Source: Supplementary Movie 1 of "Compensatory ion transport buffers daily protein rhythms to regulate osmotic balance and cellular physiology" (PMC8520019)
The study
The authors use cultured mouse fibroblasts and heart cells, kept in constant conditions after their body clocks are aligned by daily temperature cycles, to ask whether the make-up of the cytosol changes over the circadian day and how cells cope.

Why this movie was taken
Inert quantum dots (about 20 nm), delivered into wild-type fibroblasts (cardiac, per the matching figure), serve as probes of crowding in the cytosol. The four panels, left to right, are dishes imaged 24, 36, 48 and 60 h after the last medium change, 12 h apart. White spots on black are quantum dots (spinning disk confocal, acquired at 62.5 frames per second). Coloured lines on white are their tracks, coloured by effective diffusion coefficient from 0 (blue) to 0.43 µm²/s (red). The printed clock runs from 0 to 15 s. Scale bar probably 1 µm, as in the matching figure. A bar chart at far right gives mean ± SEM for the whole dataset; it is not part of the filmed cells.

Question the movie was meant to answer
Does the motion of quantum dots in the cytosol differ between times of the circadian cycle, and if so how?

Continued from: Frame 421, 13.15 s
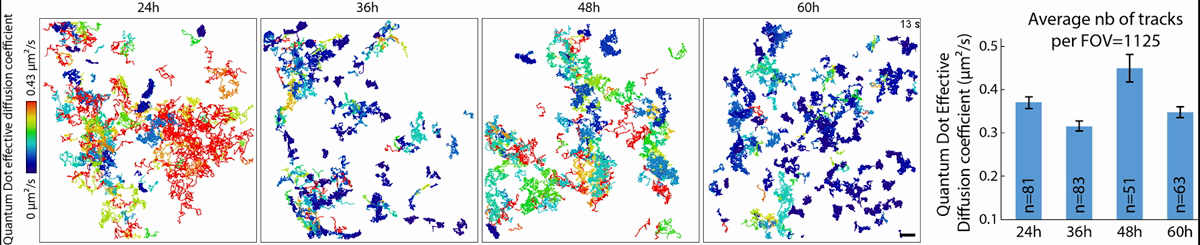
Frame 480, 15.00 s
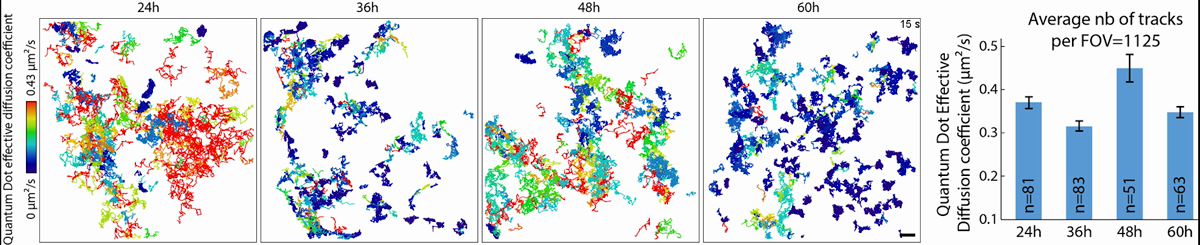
The cytosol of the 48 h patch lets a middling probe break away from the dense column of tracks. As the clock runs from 13 to 15 s, the dot first spends about 1.2 s in a tangle roughly a micrometre long at the column's edge, then runs about 1.4 µm into sparse space in 0.5 s. At its coefficient, about 0.15 to 0.2 µm²/s, free diffusion would typically cover about 0.6 µm in that time. The change of pace suggests a dot freed from local hindrance, its single value averaging slow and fast stretches. A brief push by motors or flow, or a rare run picked out among many tracks, would look the same.

Higher in the same column, a near-zero dot builds a compact tangle, so held and mobile probes coexist to the end.

The other patches keep their contrasts, but 24 h outruns 48 h only in these patches. The circadian case rests on the averages, which suggest freer movement at 24 and 48 h, not on its cause.

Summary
The cytosol is a crowded fluid, also stirred by motors and threaded by membranes and cytoskeleton, and the tracked 20 nm probes move far more slowly in it than they would in water. At 0 s it holds dots in all four patches, each from a separate dish. In the first second, fast dots roam at 24 h, 48 h is mixed, and most dots at 36 and 60 h stay compact. From about 1.4 to 1.9 s only the display fades; the dots keep moving and tracks lengthen in every patch. One 24 h dot covers about 1.7 µm in 0.2 s, too fast for the colour scale. Tracks then accumulate to 15 s and these contrasts persist. Fast dots fill a mesh at 24 h and cross sparse gaps at 24 h (7.5 s) and 48 h (11.3 s), so those gaps are not sealed. Slow dots mostly thicken their tangles, though one at 36 h shifts by 9.4 s, and a middling one at 48 h leaves its tangle by 15 s. Paths generally double back, as expected from random motion, but crowding, binding, caging and metabolic stirring could all affect them. No patch visibly changes its mobility within 15 s.

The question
Partly. Dots move more freely at 24 and 48 h than at 36 and 60 h, the alternation expected of a daily rhythm. The tracks show this by 1.35 s and still at 15.00 s, and the dataset averages agree: about 0.37, 0.31, 0.45 and 0.35 µm²/s. The difference is modest, at most about 1.4-fold, and the 24 and 60 h averages are barely separated. The probe can report crowding: in the companion movie of cells in media of different osmolality, its average falls from about 0.46 µm²/s at 175 mOsm to 0.05 at 900 mOsm. Each patch is one small region, and the patches misrepresent the averages: 24 h looks faster than 48 h, and 60 h looks slower than its average. Two cycles sampled every 12 h cannot define the rhythm's shape or exclude drift or dish differences. Nothing here identifies the cause or shows that the clock drives it.

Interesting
1. Near-stationary and fast dots share regions (5.64 s, 24 h patch at 7.5 s). Slow dots are brighter than fast ones at 24 h, so some are probably clumped; others may be bound or in endosomes. In COS-7 cells, slow quantum dots probably sit in cortical actin, while dots near water speed escape slower imaging (PMC5364406). Phase might thus alter the held fraction as well as fluid crowding. Coexistence is fairly certain, its cause is not. Compare full coefficient distributions and displacement over time at faster frame rates, with endosome markers and genetically encoded particles.

2. In the 24 h patch, a fast mesh lies beside a slower, mixed region through 15.00 s. Local ER or actin density could create such domains. The pattern is clear in this patch, but its generality is unknown. Map mobility alongside ER and actin labels, then perturb actin.

3. Large areas stay untracked at 36 and 48 h, even at 15.00 s, as does the bright cluster at 24 h. Organelles could exclude dots, or dots there could be sparse, out of focus or, in the cluster, too clumped to follow. Confidence is low, because some sparse areas proved accessible. Label nucleus and organelles, and track in three dimensions for longer.

